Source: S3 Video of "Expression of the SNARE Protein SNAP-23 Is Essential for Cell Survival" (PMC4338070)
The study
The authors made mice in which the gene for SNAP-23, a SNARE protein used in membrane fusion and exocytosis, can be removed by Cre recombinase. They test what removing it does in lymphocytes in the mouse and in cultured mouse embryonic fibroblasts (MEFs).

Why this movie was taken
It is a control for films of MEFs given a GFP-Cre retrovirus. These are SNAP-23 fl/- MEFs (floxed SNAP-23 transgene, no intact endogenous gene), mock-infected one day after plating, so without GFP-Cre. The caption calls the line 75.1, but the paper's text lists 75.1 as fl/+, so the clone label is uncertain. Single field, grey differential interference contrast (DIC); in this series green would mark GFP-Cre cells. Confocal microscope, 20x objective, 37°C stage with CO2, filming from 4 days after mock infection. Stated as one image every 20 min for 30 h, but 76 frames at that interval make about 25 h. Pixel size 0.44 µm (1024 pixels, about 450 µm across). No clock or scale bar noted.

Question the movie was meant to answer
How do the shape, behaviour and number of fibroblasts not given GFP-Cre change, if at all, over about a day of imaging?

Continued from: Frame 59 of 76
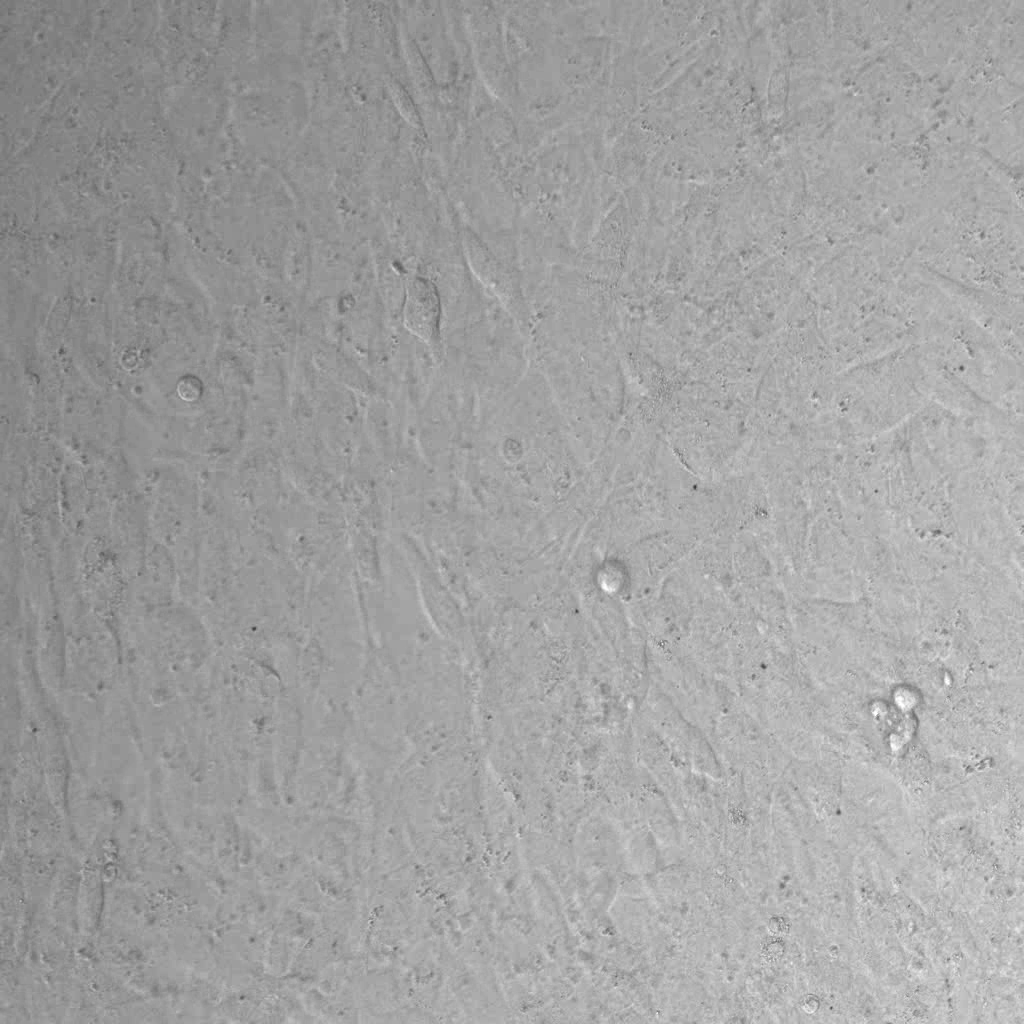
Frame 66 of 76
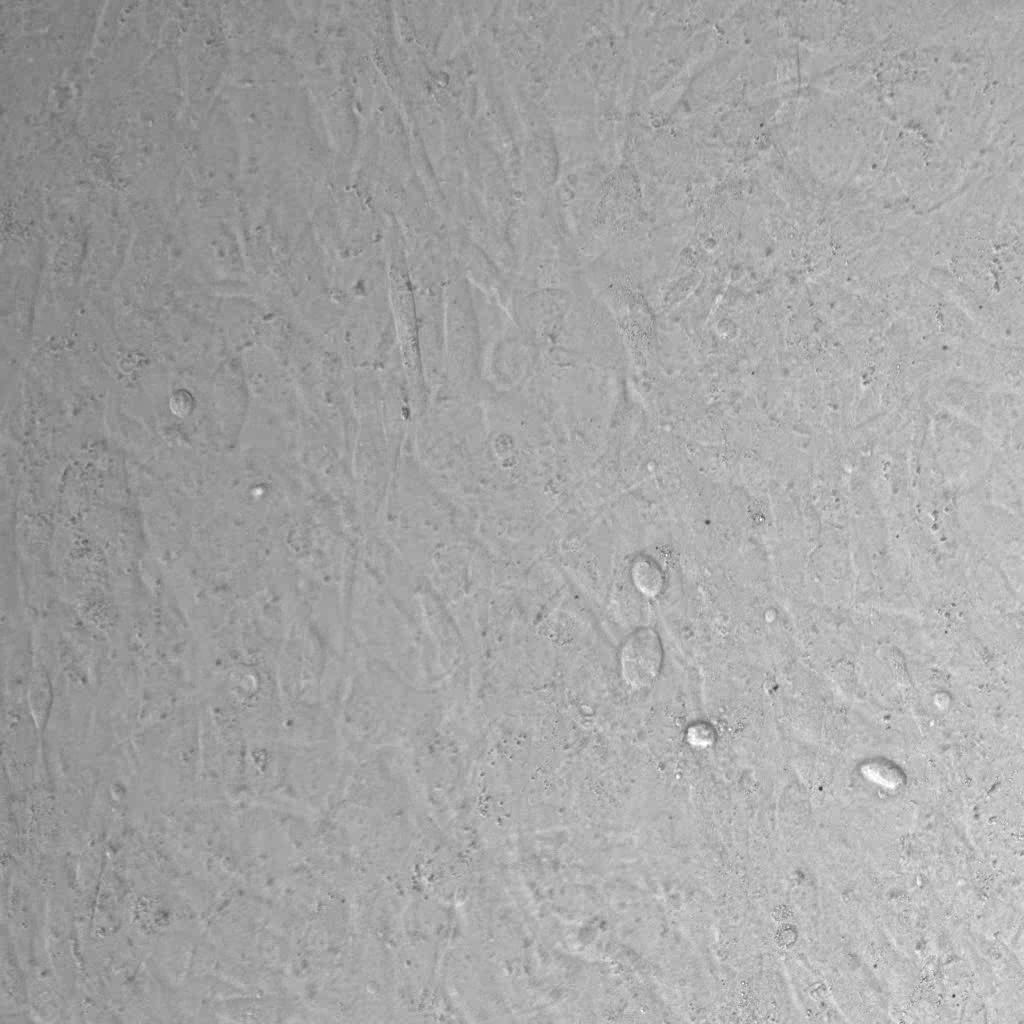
The same death sequence repeats in this control. Over about 100 min, the lower-right cluster loses its separate blebs, passing through three lobes, then an oval with one small sphere, to a smooth 13 by 20 µm capsule. The blebs are probably retracted or merged as cortical contraction wanes, though some may detach. To its left, a granular cluster with scattered fragments appears within 40 min; over the next hour its core tightens into a 13 µm sphere and most fragments go, consistent with apoptotic bodies shed and then cleared or washed away.

The dying sphere right of centre becomes a pointed oval, rounds again, and reaches about 14 by 19 µm. Early swelling is possible, but its changing shape leaves residual attachment or pulling by neighbours open. Beneath it, a larger cell gains a distinct outline within 40 min, becoming a 19 by 27 µm oval without blebs, so retraction or mitotic rounding is plausible.

Meanwhile, the granular cell left of centre stretches from roughly 35 to 85 µm, so attached fibroblasts still polarise and grip.

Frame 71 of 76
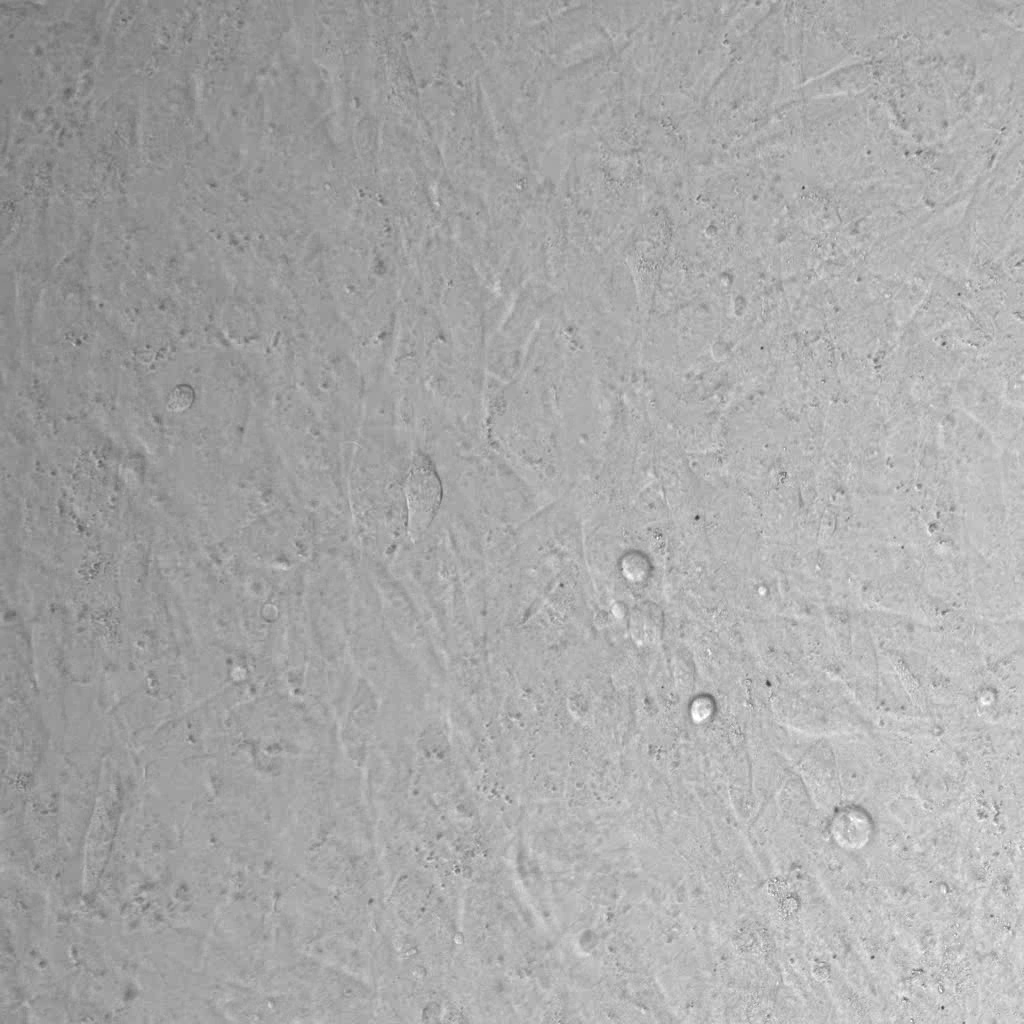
The larger oval below the dying sphere was a mitotic cell, which settles my retraction-or-mitosis question. One interval later it is replaced by two touching, similar-sized rounds that fade over the next 40 min, leaving ridged, granular texture, as expected if daughters rebuild adhesions and respread. The furrow again falls between frames, but this is strong evidence that cells here still divide and probably complete cytokinesis.

The lower-right capsule changes shape for about 80 min, then within 20 min becomes a granular, lower-contrast sphere about 19 µm wide. Earlier dying cells swelled this way before collapsing, so its membrane is probably failing. The sphere above the daughters rounds to about 14 µm without further enlargement, weakening my early-swelling reading. The fragment-shedding cell stays near 12 µm as its debris clears.

Left of centre, the stretched cell shortens from about 85 to 40 µm, mostly in the last interval, its rear drawing toward its leading end. Adhesion release and actomyosin contraction probably drive this.

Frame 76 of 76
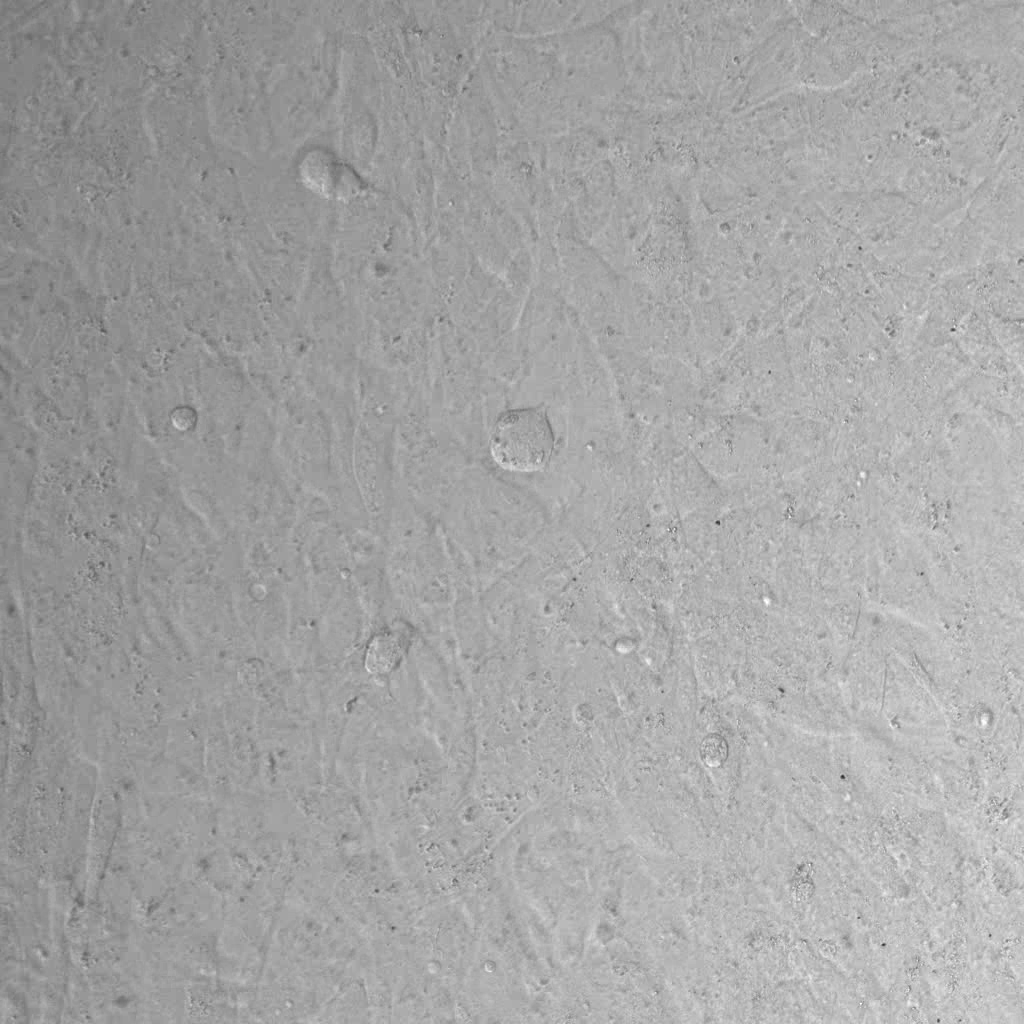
The control ends as it ran: cells die and probably divide within a layer that stays spread and continuous. The lower-right granular sphere collapses within about 40-60 min, as expected once its membrane fails. The sphere above the daughters goes from a crisp outline to a faint granular remnant in one interval, without clear swelling, so swelling before collapse isn't universal or can be missed at 20 min sampling. The fragment-shedding cell turns granular beside a spindle-shaped cell; membrane failure or engulfment would fit. By contrast, one compact sphere of about 11 µm near the left edge has kept its outline for at least 13 h, so a round body need not progress to collapse within the filming time.

At upper left, a cell rounds to about 23 µm within 20 min, then shows a deep cleft one interval later. This may be a furrow, though its unequal lobes leave blebbing possible. A 27 µm cell near the centre has just retracted, its pointed corners probably residual adhesions; its fate is unknown.

The shortened cell travels roughly 60 µm, so it stayed motile after retracting its rear. With no GFP seen, rounding, death and migration are all baseline here; crowding prevents judging net cell number.

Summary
These fibroblasts hold a thin, crowded layer through adhesions and actomyosin, probably supported by the membrane traffic SNAP-23 serves, though DIC can't show fusion. Over about 25 h at the stated interval, the layer stays continuous while individual cells migrate, retract, respread, divide and die. Compact round bodies roughly double by 6 h, to a dozen or more, then become fewer, with the crispest ones scarce in the last third. A granular spindle retracts to a capsule by 6 h, regains tapered ends by 9 h, then travels roughly 70 µm between about 13 and 16 h. Several cells follow an apoptosis-like course: they bleb, become smooth spheres, then turn granular and collapse. Collapses fall near 4, 7 and 12 h, cluster between 15 and 19 h, and recur at 24-25 h. Large round cells are replaced by touching pairs that fade into the layer near 6, 7, 11.5, 14 (two cells), 15.5, 17 and 22 h. A two-lobed cell with a narrow waist at 14 h and a clefted one at 25 h are possible furrows. No GFP is seen.

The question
The movie answers partly. Shape and behaviour are clear: most cells stay flat or spindle-shaped and motile (frames 1, 19, 39, 76), while a minority round up. Some rounded cells respread, some probably divide (frames 18-22, 35-37, 42-48, 51-53 and 66-68), and some die (frames 12-16, 23-37, 46-56 and 58-75). At least eight probable divisions and about nine collapses can be followed, so neither clearly outweighs the other, and the layer shows no progressive collapse. These cells therefore remain viable as a population, with background death. Net number is still not answered, because borders overlap, cells can cross the field's edges, and events in flat cells are missed. One field and an uncertain clone label also limit it as a baseline; a second mock-infected field of the series starts with fewer round bodies. This movie can't by itself show what SNAP-23 loss does.

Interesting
1. Dying cells follow a repeated course, from blebs to smooth sphere to collapse, that takes from about 2 h to 7 h, while one compact sphere persists for at least 13 h. This probably reflects apoptosis with late membrane failure; I'm fairly confident in the sequence, less in the mechanism. Caspase-3/7 and annexin V reporters, propidium iodide and a caspase inhibitor would test it. Labelled neighbours would show whether they engulf the remnants.

2. A migrating fibroblast withdraws its ends, then re-elongates and moves on, so retraction need not mean death. The shape changes are clear; transient adhesion release with actomyosin contraction is a guess. Paxillin and myosin reporters, with ROCK or myosin inhibition, would test it.

3. Most probable daughters lose their rounded outlines within about 40-60 min, though one stays compact longer than its sister, suggesting fast respreading that could need exocytic membrane delivery. I'm fairly confident in the divisions; a SNAP-23 role is speculative. Imaging every 1-2 min with labelled chromatin and membrane, comparing intact and deleted cells, would test it.

